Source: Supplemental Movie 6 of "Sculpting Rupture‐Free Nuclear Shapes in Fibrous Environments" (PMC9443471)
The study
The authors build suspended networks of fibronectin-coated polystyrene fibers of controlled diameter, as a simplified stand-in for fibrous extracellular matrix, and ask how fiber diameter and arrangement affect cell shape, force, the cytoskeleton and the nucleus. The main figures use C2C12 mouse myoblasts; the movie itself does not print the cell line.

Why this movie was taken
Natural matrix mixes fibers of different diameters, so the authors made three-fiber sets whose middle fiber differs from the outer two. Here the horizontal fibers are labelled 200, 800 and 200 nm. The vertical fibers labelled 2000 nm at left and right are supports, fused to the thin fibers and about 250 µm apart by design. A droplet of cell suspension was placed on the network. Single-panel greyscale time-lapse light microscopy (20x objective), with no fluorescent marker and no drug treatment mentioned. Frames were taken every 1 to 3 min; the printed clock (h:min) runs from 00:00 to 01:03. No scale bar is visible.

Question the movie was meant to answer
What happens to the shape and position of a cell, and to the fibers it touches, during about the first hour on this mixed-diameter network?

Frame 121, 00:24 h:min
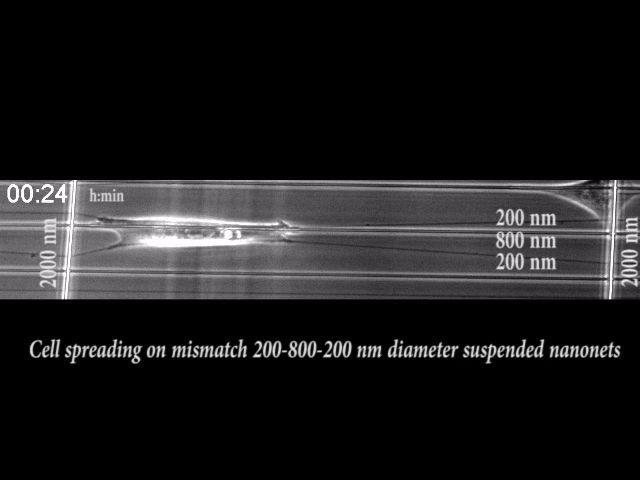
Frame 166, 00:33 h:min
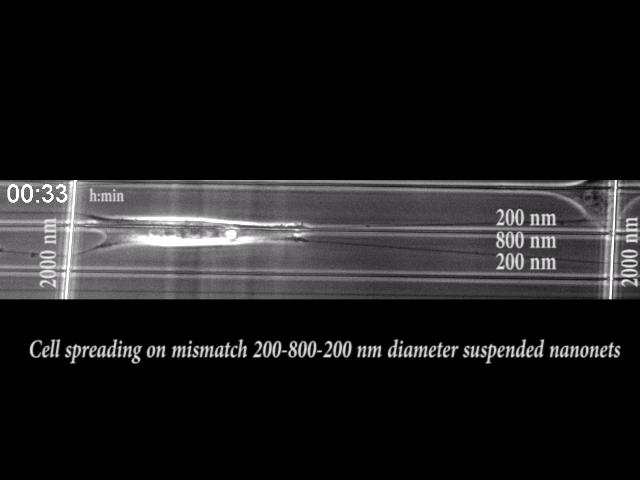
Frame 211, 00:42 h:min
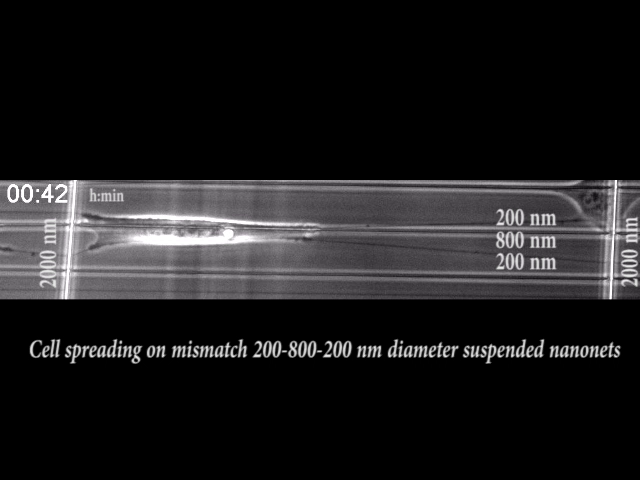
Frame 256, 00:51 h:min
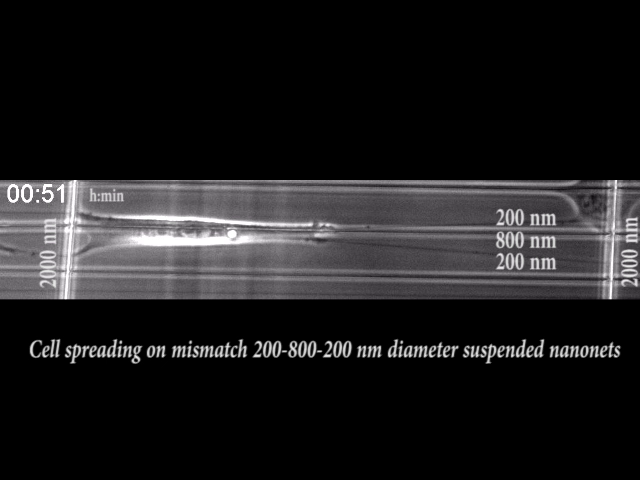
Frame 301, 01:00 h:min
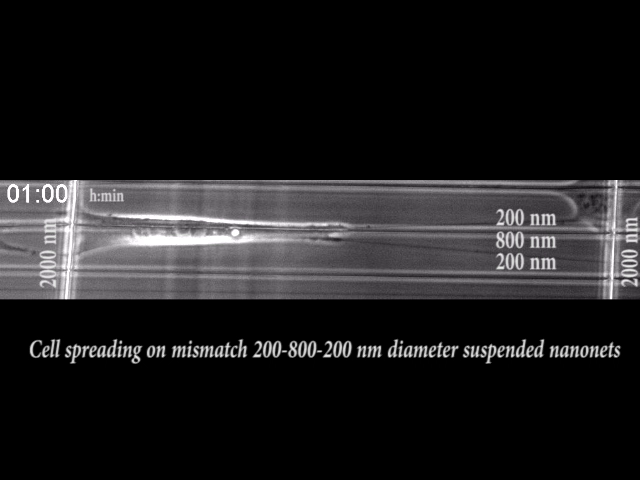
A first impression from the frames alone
Strand deflection plateaus while the cell keeps lengthening. Seen: the lower strand is drawn in steadily until about 00:27-00:30. It then stays at roughly 8-9 µm for half an hour, while the far tip moves on by almost 20 µm (by eye, from the 250 µm support spacing). Inference: spreading and inward pull uncouple. The cell may hold a tension set-point, the stretched strand may stiffen geometrically, or the thick body between the strands may physically resist further approach. As the contact lengthens and the far end moves toward mid-span, the same deflection need not mean the same force, so force could still be changing under a flat deflection trace.

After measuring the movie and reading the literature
Cell keeps stretching after its pull nearly stalls
In one cell, a very thin fiber is pulled in quickly for about 25 minutes and then barely further at the cell's moving tip, although the tip travels another 23 micrometres; the free fiber goes on tilting more steeply, so the pull has slowed but need not have stopped.

No force was measured here and no second triplet cell exists in these movies; what follows is one triplet cell and two doublet cells.

A rounded cell lands on a 200-800-200 nm fiber set, spreads, and draws the lower thin fiber inward. The first reader saw this deflection level off at about 00:27-00:30 while the cell kept lengthening. That is confirmed in this one cell. Across 22 real time points, deflection at the right tip is 8.5 µm at 27 min and 8.9 µm at 63 min, while the tip travels 23 µm. The bright body edges also stop approaching, about 14 µm apart.

But the tip is a moving ruler, sliding along a sloping strand towards the far support. At one fixed place on the free strand, deflection goes on rising from 5.6 to 7.0 µm, and the strand tilts 24% more steeply between 27 and 63 min. The rate falls about fivefold near 24 min but stays above zero. If tension is constant or rising, a steeper strand means more transverse load at that end. This is inference: it supports the reader's caution that force may change under a flat trace, and leaves 'uncoupling' and a set-point unproven.

Slowing after a fast start occurs in 3 of 3 cells measured: here, in the 200-800 doublet (about 25 min) and in the 200-200 doublet (about 29 min on a clock that started before landing). The later rise is clear in 2 of 3; the 200-200 cell is nearly flat, with no significant rise in 2 of 8 traces. Similar slowing at very different deflections argues against one universal stiffening threshold. It does not exclude a steric limit set by each body. The frozen body width and flat tip gap favour that rival, so I give it 30%.

The source paper already plots the core of it. Figure 4a shows mean force on the 200 nm fiber of 200-800 doublets (n=10-12) rising to about 65-70 nN by 40 min and then nearly flat, while mean area still grows. The passages I read do not discuss this, and I found no force trace for the triplet. The text calls spreading fast, then gradual, and the methods already use pole loads on a tensioned beam.

Best reading, about 55%: ordinary two-phase spreading, with the flatness exaggerated by the moving contact point. Deciding it needs beam fits in many triplet cells with both ends free, with contractility blocked before and after the break. Real in this cell, partly in print, modest interest.

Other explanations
1. Steric limit from the thick body (30%). For: body width freezes at about 14 µm from 27 min, and tip deflection is flat from 42 min, so the tip gap to the middle fiber is probably steady too. Against: only that slowing has similar timing in cells of different geometry; body size could limit each one, so not excluded. An earlier statement of mine, that the tip strand keeps approaching the middle fiber, is not borne out by the tip trace and is withdrawn.
2. Tension set-point (8%). For: published mean force in 200-800 doublets is nearly flat after about 40 min (Fig. 4a[v]); Movie 2 left-side traces go flat. Against: tilt still climbs in Movies 6 and 5. Not excluded without tension.
3. Geometric stiffening of the strand (5%). Against as sole cause: slowing also at about 1.4 µm deflection in Movie 2. Pretension unknown.
4. Outside contacts (about 2%): left support, the neighbour cell at upper right, and dark material on the same strand left of the support from about 42 min. Against: these come after the break, apart from the upper-right cell, which touches the other strand. They could affect late tilt.
5. Artefact (repeats, drift, focus): repeats averaged, drift subtracted; the same tracker recovers the large early rise.

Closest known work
PMC9443471 (source; opened): same assay, mean force plateau during continued spreading plotted for 200-800 doublets; differs in geometry and in not commenting on it. Left as new: a time trace for one triplet cell, and the split between a flat tip deflection and a rising strand tilt. PMC2581916 (opened, abstract and introduction passages): fibroblasts on 2D spread in phases, low traction during continuous protrusion and high force late; same separation of protrusion and force, opposite order, flat substrate. PMC12436249 and PMC12557527 (title and opening only, not opened): spreading versus force on talin; single-fiber forces. Searches: checks (36 returned nothing relevant).

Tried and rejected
Left-hand slope as a force measure: rejected after about 42 min, cell covers the strand, values scatter 0.27-0.74. Upper bead: lost to another feature from 30 min, so the upper strand is unmeasured. First tip finder caught background before 48 min; replaced by the adhesion-patch tracker. Absolute force: not attempted, pretension unknown. Movies 7 and 4: not measured. Movie 5 x=575: too near the support.
Measurements against my reading: flat tip gap and frozen body width (fit a steric limit); Movie 2 left-hand points nearly flat late (upper x=300 p=0.095, lower x=300 p=0.14), so a residual rise is not general; Movie 2 breaks later on the clock, its cell lands some minutes after zero, and its traces start at 5.5 min; the published 200-200 mean force keeps rising although this one 200-200 cell nearly stops.

